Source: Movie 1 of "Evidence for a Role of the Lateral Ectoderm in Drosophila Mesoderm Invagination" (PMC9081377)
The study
The authors image living Drosophila embryos, use a femtosecond near-infrared laser to disrupt chosen groups of cells, and build a computer model, to ask whether tissue outside the mesoderm plays a part in its folding.

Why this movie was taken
It is a test of the laser method, done in a tissue other than the folding mesoderm. It shows the lateral region of one embryo expressing E-cadherin-GFP, which marks cell outlines; in this experiment the embryos were at stage 8-9, in a region where many cells are dividing. A 920 nm laser was scanned over a region of about 5 by 9 cells for about 3 s, tuned to avoid obvious membrane damage. After a title card, frames are labelled "Pre" (before laser) or "Post" (after), with a clock, probably min:s. Outlines at the current time are green, those of the first frame magenta; where they coincide they look white. Whether one or several depths were treated is not stated for this movie. No scale is given.

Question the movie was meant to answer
Do the treated region and the cells around it change shape or position after the laser, and if so, how, where and how soon?

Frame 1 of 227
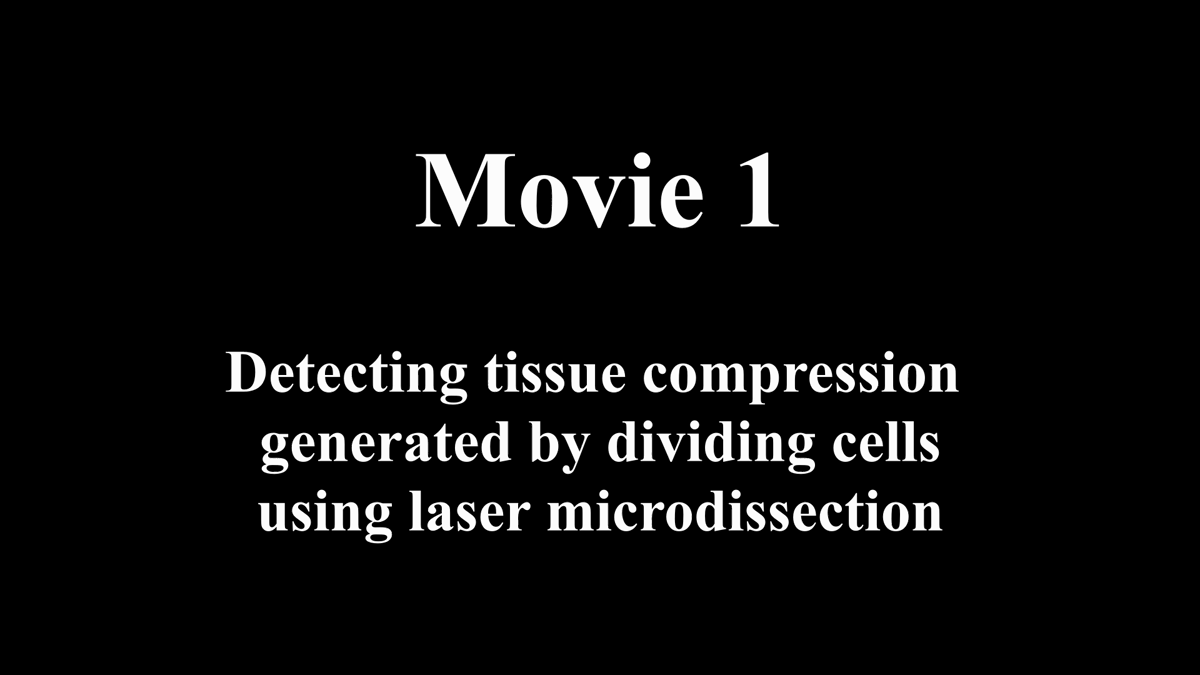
The lateral ectoderm of a stage 8-9 Drosophila embryo is a single-layered epithelium whose cells are joined near their apical surface by adherens junctions. There E-cadherin, here tagged with GFP, grips its partners on neighbouring cells and links through catenins to cortical actomyosin, so a pull or push in one cell is passed on to the next. From other work, cells at these stages enter mitosis in patterned groups: each rounds up as its cortex stiffens and its internal pressure rises, widening apically, and then elongates and divides. In a confined sheet, such cells probably squeeze their neighbours.

The laser will test this by weakening a patch of about 5 by 9 cells while trying to spare their membranes. If the patch had been holding tension, its surroundings should recoil away from it; if it had been resisting compression, they should push in and the patch should shrink. Movement within seconds would favour release of stored stress, whereas slower closure could also come from active wound contraction.

No tissue is visible yet, only a title card naming compression by dividing cells. That is the authors' reading, and the tissue's mechanical state remains to be shown.

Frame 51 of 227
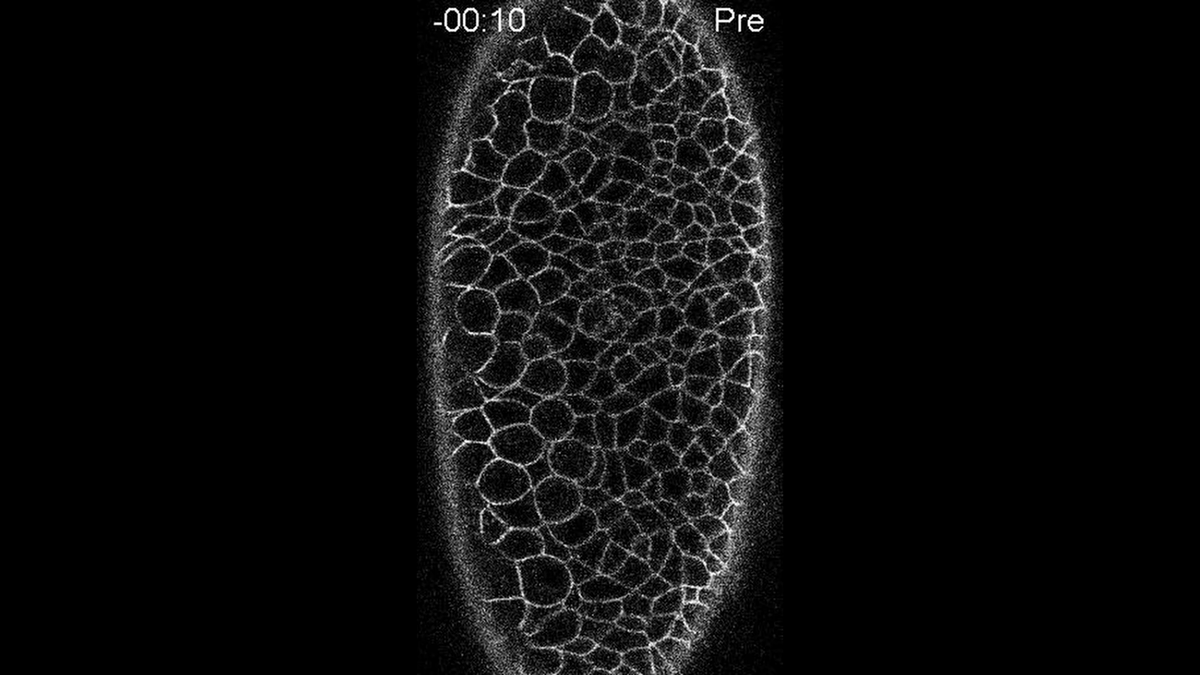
The ectoderm, seen here intact 10 s before the laser, is a continuous sheet of cells in very different mechanical states. E-cadherin-GFP outlines large, nearly circular cells strung along one flank, with much smaller polygonal cells across the middle and opposite side. The round cells are probably in mitosis, though no DNA or spindle marker confirms it. A cell near one end of the same flank supports this: it is pinched to a waist about three-quarters as wide as its two lobes, as expected of early cytokinesis.

The round cells' borders bow outward into their neighbours, some of which are squeezed into narrow wedges and crescents. A curved border suggests higher pressure inside the rounded cell, as expected when a stiff cortex encloses swelling cytoplasm. The unbroken junctions mean this push can be passed through the sheet. In other embryos at these stages, apical widening of dividing cells squeezes and elongates neighbouring ectoderm (PMC11165716).

Shape alone does not prove that the sheet as a whole is compressed: a pressurised cell can sit beside junctions under tension, and the curved embryo is cut at different depths, which also affects apparent cell size. This is the baseline, so no movement can be read yet.

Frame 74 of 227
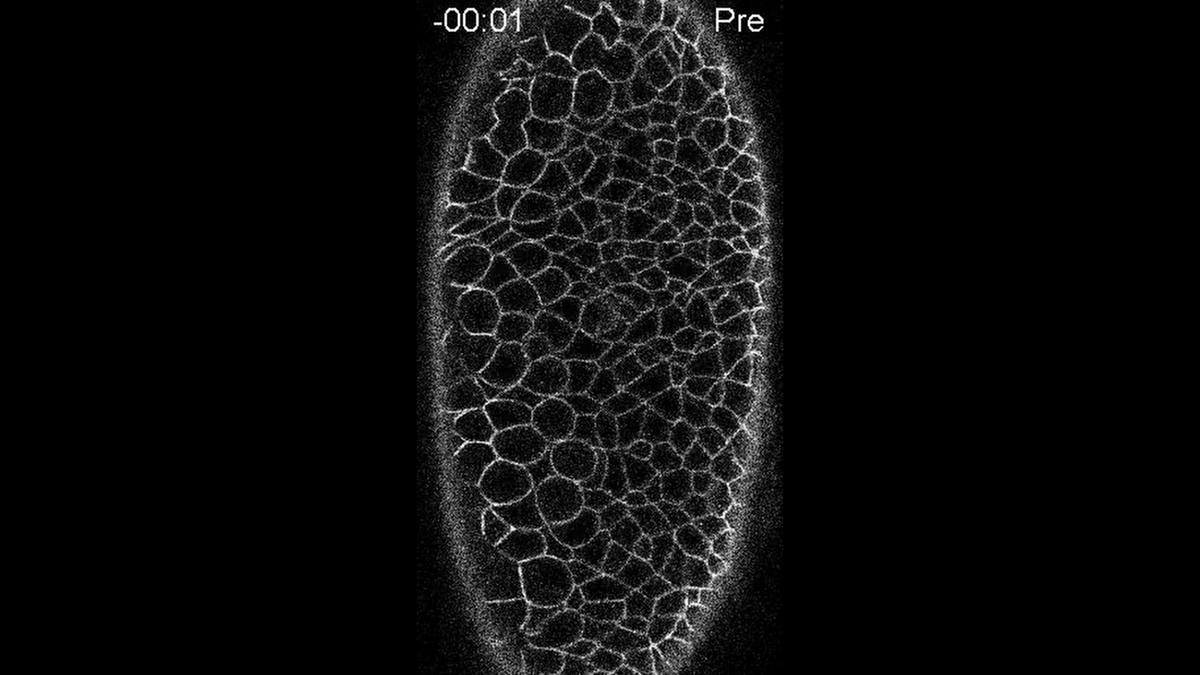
The ectoderm holds an almost steady arrangement over the last nine seconds before the laser. The large rounded cells along the flank keep their bowed borders, the cells wedged between them stay squeezed, and no cell completes a division or breaks a junction. Even the waisted cell, probably in cytokinesis, does not narrow measurably. In other embryos of these stages cells start to widen about 12 min before cytokinesis and spend about 4 min in metaphase (PMC11165716), so this stillness fits cells partway through mitosis.

Stillness does not mean the sheet is free of stress: pressure in the rounded cells and tension in cortices and junctions can balance, leaving nothing to move until one element is weakened. The sheet does slide slowly as a whole: both flanks move by about 3% of a rounded cell's width toward the small-cell side, and rows along the long axis part by a similarly small amount. Ordinary tissue movement or slight rolling of the embryo could cause this.

This background motion is slow and slightly divergent, so a larger convergence on one place soon after the laser could be attributed to the treatment.

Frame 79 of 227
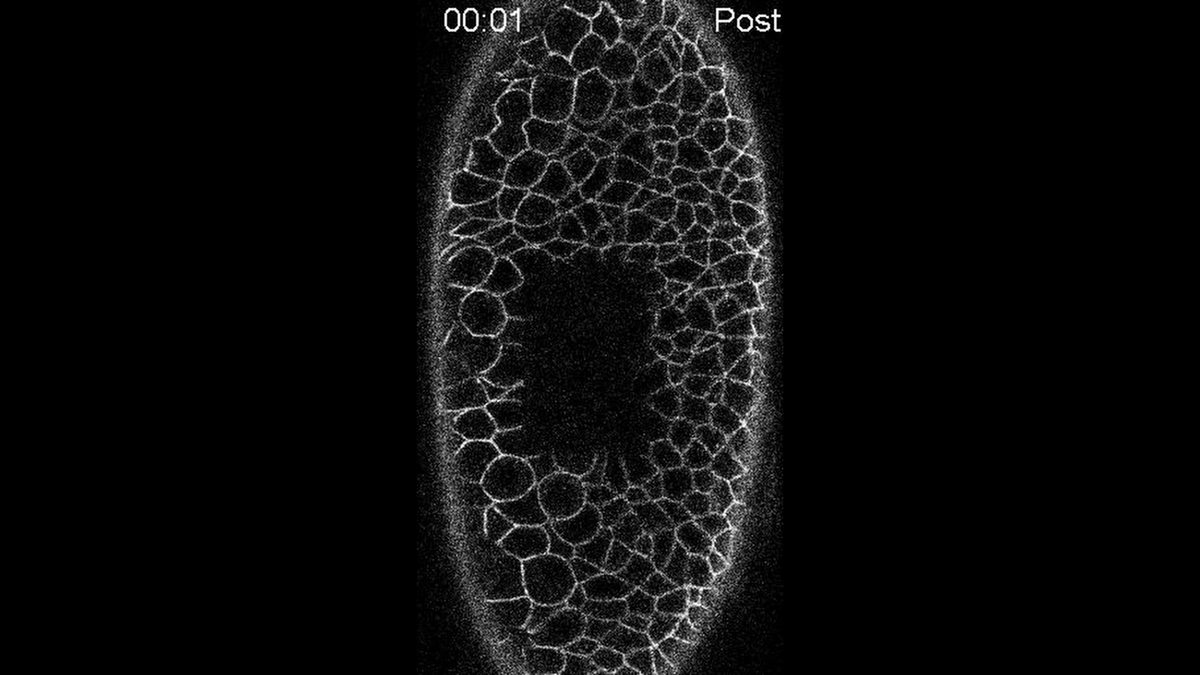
The laser has switched off the E-cadherin-GFP signal across a block of ectoderm, and the surrounding cells have already begun to move toward it. The dark block is best read as bleached tissue, not a hole: its edge cuts straight through single cells, including one rounded cell that keeps only an arc, and cut-off junction stubs still extend into it without recoiling. Lost GFP cannot show whether membranes, cytoplasm or actomyosin beneath were damaged.

The row above, the cells below and the rounded cells beside the patch have each shifted inward by nearly a tenth of a rounded cell's width, so the rows bordering it above and below are already 3-4% closer together. Small cells on the opposite flank move in by only about a fiftieth. Convergence from several sides within the few seconds of treatment is hard to explain by the earlier slow, one-way slide, and it runs opposite to recoil from a tensed patch.

This early response suggests the treated cells had been resisting their neighbours' push, probably through pressure and cortical stiffness. In stage 14 embryos, laser wounds first gape open under tension and an actomyosin cable closes them over tens of minutes (PMC3994776), quite unlike this, though contraction within the patch remains possible.

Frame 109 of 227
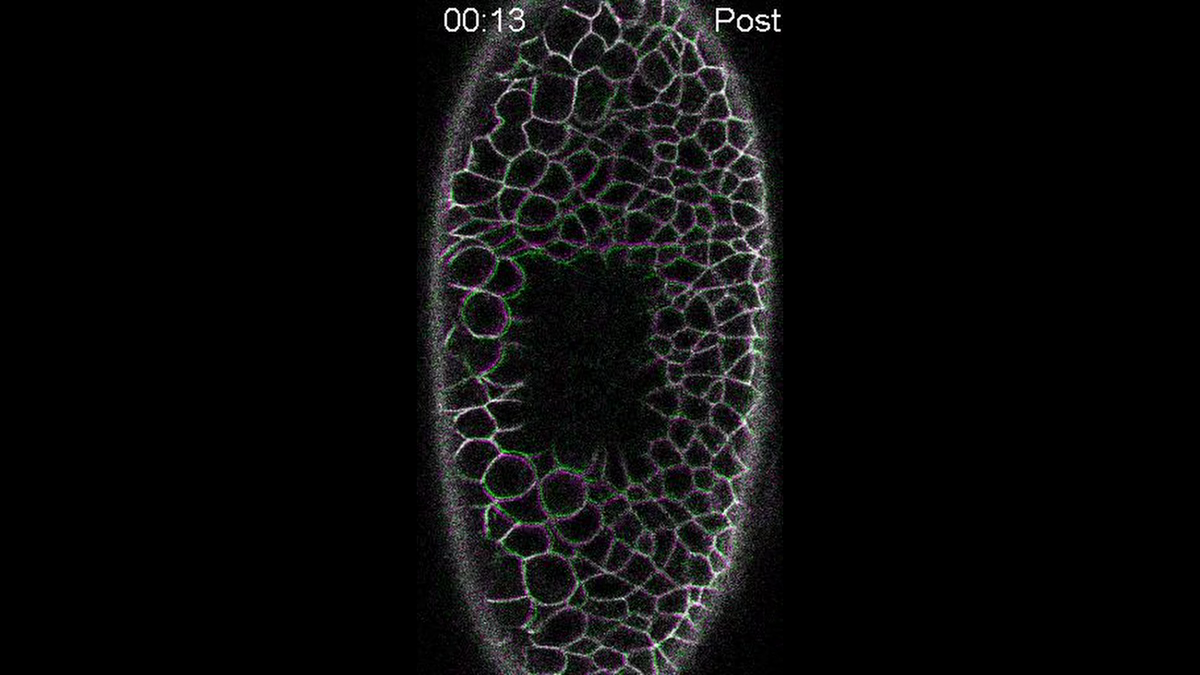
The ectoderm keeps closing in on the treated patch: the step already made by 1 s is followed by slower creep. Since the overlay's reference is now the 1 s frame, its offsets show only added movement. In these 12 s the bordering rows approach by almost as much as in that first step, and the pace is already falling, leaving them 6-7% closer than before treatment. The row above and the cells below advance about equally, and the rounded cells nearest the upper corner move inward. The middle of that flank and the small cells opposite hardly move, so the sideways push is uneven.

The rounded cells travel without obvious flattening, and two or three rows above follow with less displacement farther away, as expected when junctions pass force through a viscous sheet. Stored compression relaxing into a softened patch probably explains this. Contraction inside the patch cannot be seen, because myosin is unlabelled, but in a younger embryo of the same study an equally darkened block kept its borders nearly still, so this treatment does not by itself draw tissue in.

Far above, division continues: the waisted cell's neck narrows by about a sixth, and one of two large adjoining cells begins to fold in its border on one side. The patch stays dark, so its cells' integrity remains untested.

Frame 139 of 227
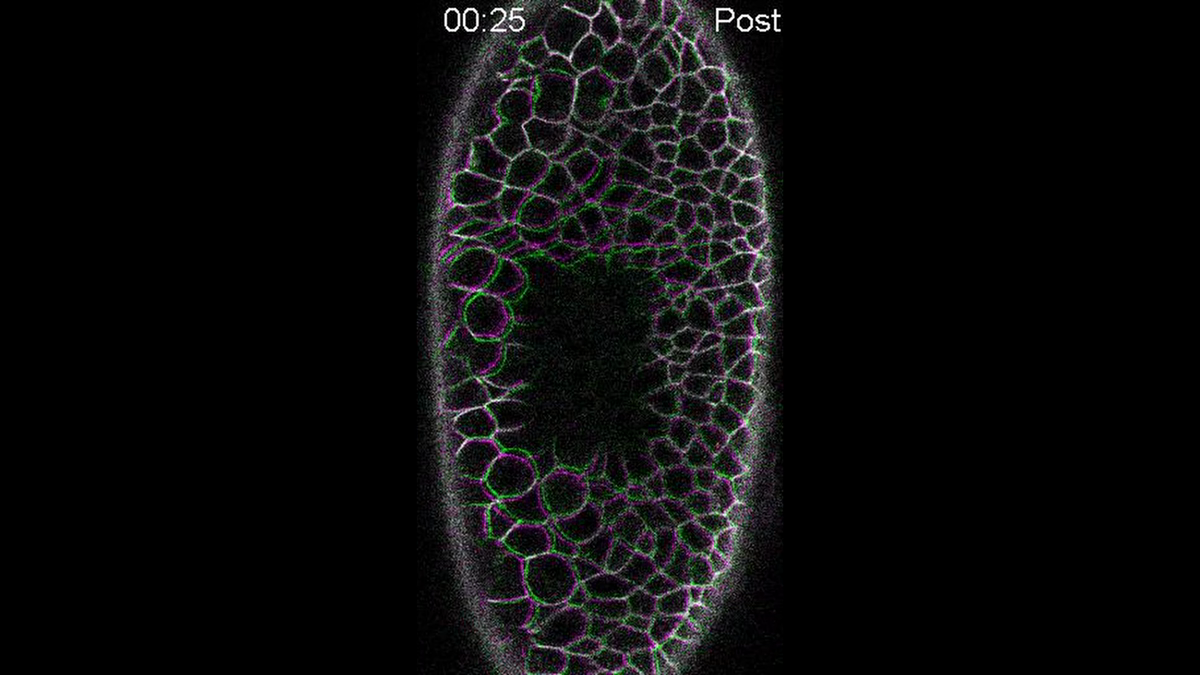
The ectoderm is still flowing into the treated patch, but more slowly: the rows above and below it close by about two-thirds as much as in the preceding 12 s. Each has now moved in by about a fifth of a rounded cell's width since before the laser, and the gap between them is about 8% shorter. Three rows above follow, with displacement fading outward, as expected if adhesion passes force through a viscous sheet. Rounded cells beside and below edge inward while staying round, so they are probably carried or pushed rather than emptying their own pressure.

Closure is now much the same from above and below but lopsided across the flanks. Small cells bordering the patch have stayed almost in place, while those farther out begin to slide outward with the sheet, so the gap between flanks has nearly stopped narrowing. Decaying creep fits compression draining against drag, but a weakening contraction in the bleached patch could do the same.

Far above, the waisted cell keeps narrowing, and both large adjoining cells now fold in one border, where E-cadherin looks brighter. These are probably one-sided cytokinetic furrows pulling on adherens junctions, independent of the laser.

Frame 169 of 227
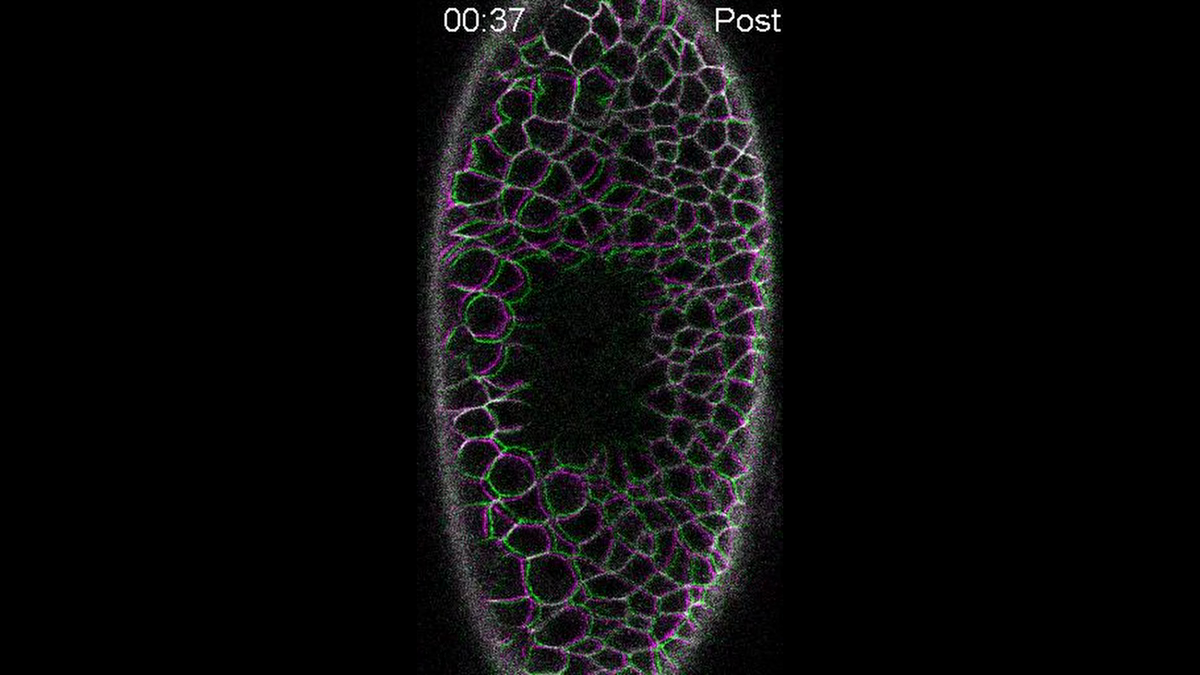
The ectoderm's collapse into the patch is losing speed: the row above and the cells below hold the ground gained by 25 s but add little over the next 12 s, and neither springs back. This fits stored compression running down until pressure, junctional tension and drag nearly balance. A wound contraction that strengthens with time should have pulled these borders in faster, so slowing weakens that explanation, though a brief or weak contraction remains possible.

The rounded cells keep their round outlines, so they probably retain their own pressure and stiff cortex while the surrounding sheet relaxes. Most of what still moves is the whole sheet, sliding slowly toward the small-cell side as it did before the laser. The small cells opposite the patch go with it, away from the patch, and the rounded cells' remaining advance is of similar size, so neither is good evidence of continued closure.

Far above, cytokinesis advances. The furrow of one large cell now cuts about two-fifths of the way across, its neighbour's forms a short bright fold, and the waisted cell's neck is down to about three-fifths of its width before the laser. The patch remains mostly dark, leaving its membranes and myosin unassessed.

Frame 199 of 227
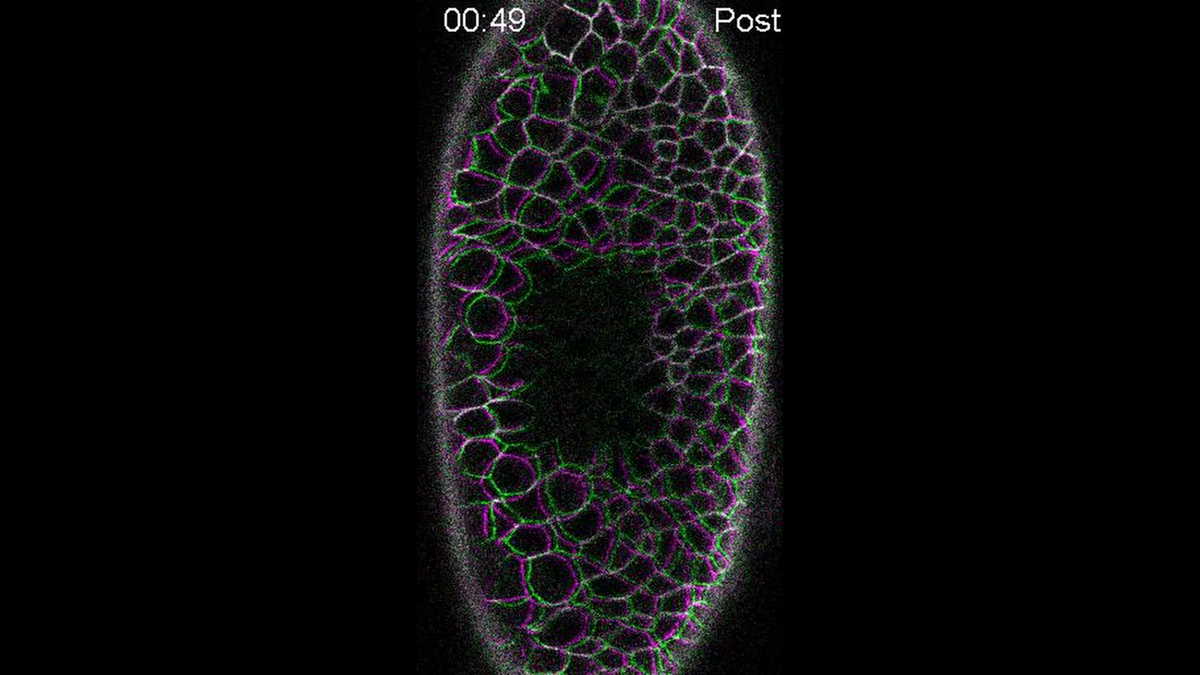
The ectoderm has settled into a near-plateau around the treated patch: from 37 to 49 s the rows above and below keep their inward offsets, with almost no further closure and no rebound. The early movement therefore looks like a one-time release of stored stress. The lasting offset suggests the patch has not regained its former resistance, but it has not collapsed either. Its cells probably still fill their space, since cytoplasm hardly compresses and a narrowing cell must lengthen or bulge out of this plane, which one optical section cannot show. Both flanks continue the slow slide toward the small-cell side.

No second, faster closure appears. In stage 14 embryo wounds, actomyosin cables close the hole over tens of minutes (PMC3994776), so this interval is too short to rule out a later contraction.

E-cadherin-GFP outlines have not visibly returned in the patch, consistent with slow junctional exchange, though damage remains possible. Far above, the large cell with the deeper furrow now has two round lobes with a faint line beginning to span between them, and its neighbour's furrow deepens, which makes cytokinesis much the best reading.

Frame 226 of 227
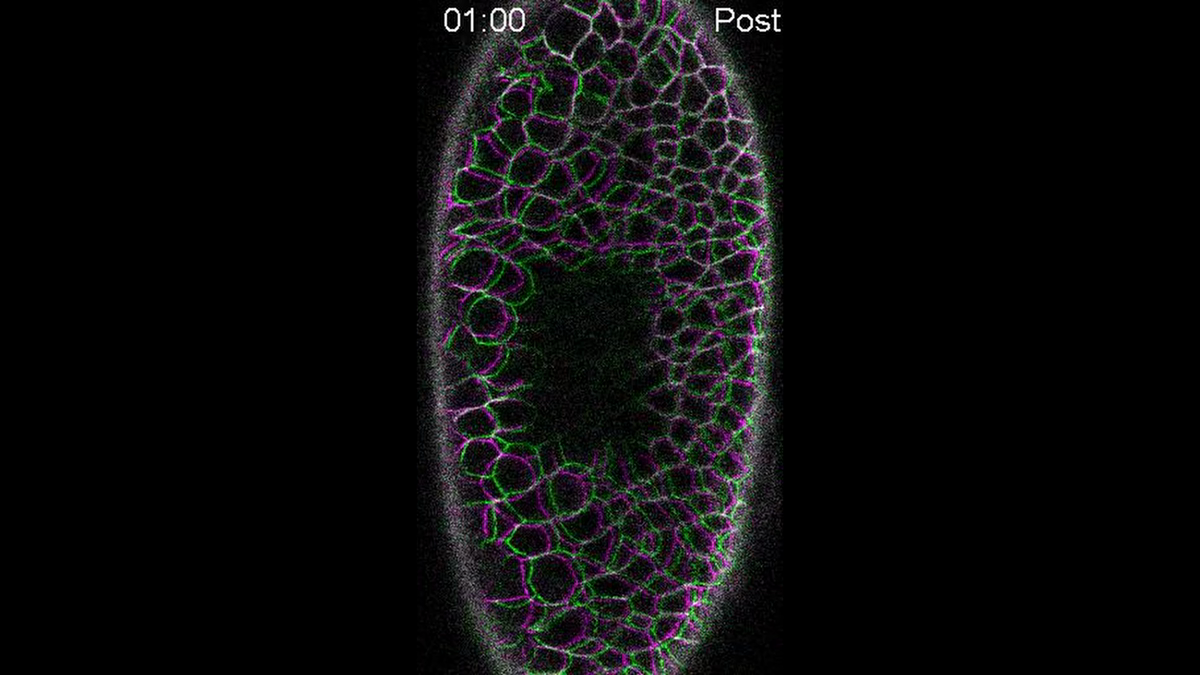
The ectoderm holds its shortened arrangement through the end of the first minute, with no clear further closure along the long axis since 49 s. Stored stress has probably run down to a balance with remaining pressure, junctional tension and drag. The rows above and below keep their inward offset. The small cells opposite do not keep their 1 s positions: they have slid away from the patch by about a tenth of a rounded cell's width, so the gap between flanks reopens slightly.

The sheet below and much of both flanks move in that same direction, continuing the slow slide seen before the laser, perhaps ongoing tissue movement or a slight roll of the embryo.

Overall, inward movement begins within the seconds of treatment, decays through about 25 s and then stops. This is the behaviour expected of a compressed sheet whose patch has lost resistance, though an early, brief contraction inside the patch remains possible. Mitotic rounding is a plausible source of the push, but unproven: the sheet closed equally from below, where round cells border the patch, and from above, where few are clearly round.

Far above, cytokinesis is advanced: one large cell is divided by a border across most of its width, its neighbour is furrowed about a third of the way, and the waisted cell's neck has halved. The patch stays dark, so its membrane integrity is untested.

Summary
The lateral ectoderm is a sheet in which E-cadherin junctions link each cell's cortex to its neighbours, so local pushes and pulls spread. Before the laser (to -1 s), large round cells, probably mitotic, bowed into wedge-shaped neighbours, one cell was already waisted, and the sheet only slid slowly toward its small-cell side. The laser darkened a block of E-cadherin-GFP, most simply by bleaching, although hidden damage is possible. Cells above, below and on the rounded-cell flank had shifted toward it by nearly a tenth of a rounded cell's width in the first post-laser frame. They then crept farther at a falling pace through 13 and 25 s, with rows behind following less, and held nearly steady along the long axis from 37 to 60 s. Small cells directly opposite barely moved at first, then slid away with the sheet.

Fast onset, inward direction and decay fit stored compression relaxing against drag into a patch that lost resistance. Rounded cells stayed round, so they probably kept their internal pressure. Mitotic rounding is a plausible source of the push, and dividing cells do compress neighbours in other embryos of these stages (PMC11165716), but the movie does not isolate it.

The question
Largely answered for the surroundings. They move inward: the gap between rows bordering the patch above and below is 3-4% shorter at about 1 s, 6-7% at 13 s (frame 109), about 8% at 25 s (frame 139) and nearly 9% from 37 to 60 s (frames 169 to 226). About two-fifths of this closure precedes the first post-laser frame. Post-laser overlays, which use that frame as reference, miss it; comparison with frame 74 reveals it. Above and below contribute equally. Across the flanks the response is smaller, mainly from the rounded-cell side; it peaks at about 17-25 s near 4% and loosens slightly afterwards.

The inward-moving borders imply that the treated area narrows, but its cells' shapes cannot be followed without GFP. Compression is the best reading. Brief contraction within the patch is not excluded, but in a companion movie a similarly darkened block in a younger embryo hardly narrowed over a minute, so the treatment need not cause contraction. The steady sideways slide predates the laser and cannot explain closure from opposite sides.

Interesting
First, the response is lopsided across the flanks but balanced along the long axis. Compression may be directional, or the small-cell side may be stiffer or better anchored; the background slide also opposes inward movement there. I am confident of the asymmetry, not its cause. Treating identical patches at different positions and angles, with and without mitosis (for example in *string* mutants, whose cells do not enter mitosis 14), would test this.

Second, rounded cells travel without flattening, suggesting that they behave as stiff, pressurised bodies within a softer sheet. One beside the patch widens by about a tenth in area over the minute, which could be relief of confinement or continued rounding. I am moderately sure, because one optical section hides volume and height. Volumetric membrane imaging with a mitotic marker would test it; softening the mitotic cortex, for example by reducing moesin, should make these cells deform.

Third, cells far from the patch divide during the movie. The waisted cell's neck halves between -1 and 60 s, and two large neighbours furrow from one side, beginning about 6-10 s and 20-25 s; one is nearly partitioned by 60 s. I am confident this is cytokinesis, though abscission is not seen. It shows that the sheet contains actively dividing cells, but furrows this far away probably do not drive the closure. Imaging histone and myosin markers for several minutes would show whether nearby stress relaxation alters furrowing.

